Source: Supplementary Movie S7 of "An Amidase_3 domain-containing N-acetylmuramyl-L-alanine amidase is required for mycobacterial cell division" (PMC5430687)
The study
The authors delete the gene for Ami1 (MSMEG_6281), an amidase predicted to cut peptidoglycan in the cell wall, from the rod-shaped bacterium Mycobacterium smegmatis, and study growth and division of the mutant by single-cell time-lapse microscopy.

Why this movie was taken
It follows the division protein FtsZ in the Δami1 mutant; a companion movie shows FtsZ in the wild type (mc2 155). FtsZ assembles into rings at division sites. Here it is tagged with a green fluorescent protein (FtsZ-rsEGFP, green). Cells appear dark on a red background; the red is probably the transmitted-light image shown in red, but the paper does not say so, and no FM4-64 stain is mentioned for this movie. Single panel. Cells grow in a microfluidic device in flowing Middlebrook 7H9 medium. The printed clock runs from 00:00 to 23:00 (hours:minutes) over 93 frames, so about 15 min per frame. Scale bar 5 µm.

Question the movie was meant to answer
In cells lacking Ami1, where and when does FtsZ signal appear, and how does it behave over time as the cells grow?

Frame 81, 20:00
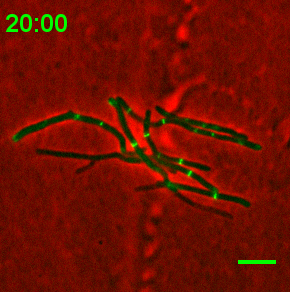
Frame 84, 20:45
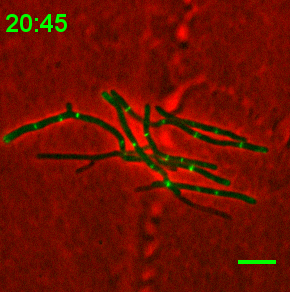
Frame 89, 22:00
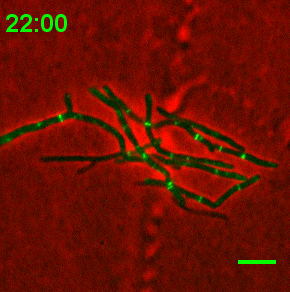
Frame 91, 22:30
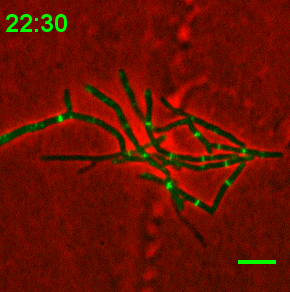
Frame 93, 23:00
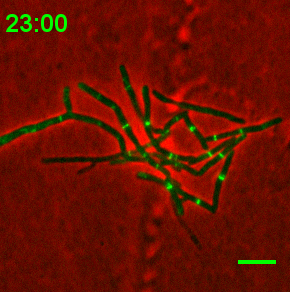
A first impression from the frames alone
Single side branch grows from the convex side of a kink where no lasting FtsZ ring stood. Seen: the arm kinks at about 19:30 to 20:00. A narrow stub appears on the convex wall, about 1 µm long by 20:45 and a few micrometres by 23:00, while the parent rod runs on to both sides. Other junctions instead bend after ring loss and open into two offset ends. Inference: a new growth pole is set up laterally rather than at an old septum. Known from the companion movies described in the notes: DivIVA gathers at the outside of such bends before a stub, and no such projection was seen in the wild-type FtsZ movie. Open question: whether the bend recruits the growth machinery or misplaced growth makes the bend. At 20:00 the bend and a slight bulge are seen together, so this movie does not settle the order.

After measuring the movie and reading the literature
Side branch sprouts beside a standing division ring
In one mycobacterium lacking the wall-cutting enzyme Ami1, a single side branch grew from the outside of a gentle bend at a spot where no division ring was seen in any frame since that wall was made, but about 1 micrometre from a ring that had already stood there for about 2 hours.

What cannot be tested comes first: neither DivIVA nor the septum is imaged in this movie, frames are 15 min apart, and everything measured concerns one branch. Cause is therefore open.

The branch is real. In the upper-left arm of this delta-ami1 colony one narrow stub leaves the convex wall while the parent rod continues on both sides. The convex edge is flat until about 19:00, bulges 0.08 um at 19:15, and stands 1.3 um out by 20:30; controls 2.1 um away stay flat.

No FtsZ ring was seen at the exact spot. FtsZ rings on the arm keep constant spacing, so they mark fixed wall. Projected back, the site shows no ring in 0 of 19 frames from 15:45 to 20:15, nor in the 12 frames before, back to when the tip had not yet made that wall. But the first reader missed a neighbour: a ring 0.95 um away stood from 17:15 to about 21:45, throughout emergence. After the bud, a third ring formed about 1.2 um on the other side at 20:45. The branch grew beside an unfinished division site and ended between two rings.

A gentle bend of 17-18 degrees existed from 17:30, over 1.5 hours before the bulge; it sharpened from about 21 to 34 degrees as the bulge became a stub. The kink therefore formed largely with the outgrowth. Against curvature as the cue: the sharpest early bend was elsewhere on the arm, one S5 focus grows on a concave side, and S2 and Fig S6 I show buds on nearly straight rods.

Against a non-septal origin: S4 shows a septal DivIVA focus making a similar stub, Fig 4B II shows a septal bud flanked by rings, and Fig S7 delta-ami1 II shows stubs at a kink labelled as leading to separation. Wild-type S6 has only paired offset stubs.

The paper already reports lateral buds in 56 of 74 mutant colonies, septal and non-septal (Figs 2, 3, 4B, S6). Fig 5B and apparently Fig S7 use this field but highlight other parts. Outer-side branching is known in Streptomyces. Left as new are the bud-to-ring distance and the timing, from a single event.

Judgement: a better measured case of a known behaviour; about 65% lateral non-septal pole, about 25% bud at an unseen septum.

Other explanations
1. Bud at an unseen septum, about 25%. For: flanked by rings A and C; S4, Fig 4B II and Fig S7 delta-ami1 II look alike. Against: no ring at the site in any frame since the wall was made; ring C came after the bud. Decisive test (membrane stain) not available.
2. Wild-type-style division with offset ends, under 5%. For: such ends make stubs. Against: those arise as pairs where cells divide; here one stub and an unbroken rod.
3. Another cell lying behind, under 3%. Against: grows continuously from zero at a fixed wall point.
4. Bending by flow or adhesion as a contributing cause, about 20%, not exclusive. For: gentle bend first. Against: sharpening mostly coincides with the bulge; the sharper early bend nearer the tip did not branch.
5. Tracking or focus artefact, under 3%: controls flat, ring spacing stable.

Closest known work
Nearest: PMC5430687 (source; opened). Same mutant, same field in Fig 5B, lateral non-septal and septal buds with FtsZ rings. Left as new: the geometry and timing at one branch (ring 0.95 um away before and during budding, second ring after, gentle bend before bulge).
PMC3297577 (opened): Streptomyces branches from DivIVA foci split off the tip focus; cites a preference for the outer side of curved hyphae. Same: young wall, outer side. Differs: naturally branching organism, no amidase loss, no FtsZ.
PMC7064781 (opened): M. tuberculosis delta-ripA and delta-ami1 delta-ripA branch; attributed to elongation machinery on the lateral wall. No ring timing or curvature found in passages read.
PMC7340271, PMC6644302 (abstract openings only): Wag31/DivIVA at negatively curved membrane and in starting polar growth.

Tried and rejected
Centreline bend alone could be biased by the stub, so the concave edge was used. Convex bulge after frame 84 overflows and was dropped. Steps in diffuse green across rings as a septum test: small and noisy, inconclusive. A corner near x=148, y=120 (frames 64-83) also sends out a stub, but cells cross there; not counted. Tip position in a check is uncertain by a few pixels, so the date the site was laid down is approximate. Searches for curvature-guided branching in mycobacteria and for corynebacterial amidase branching gave nothing closer.

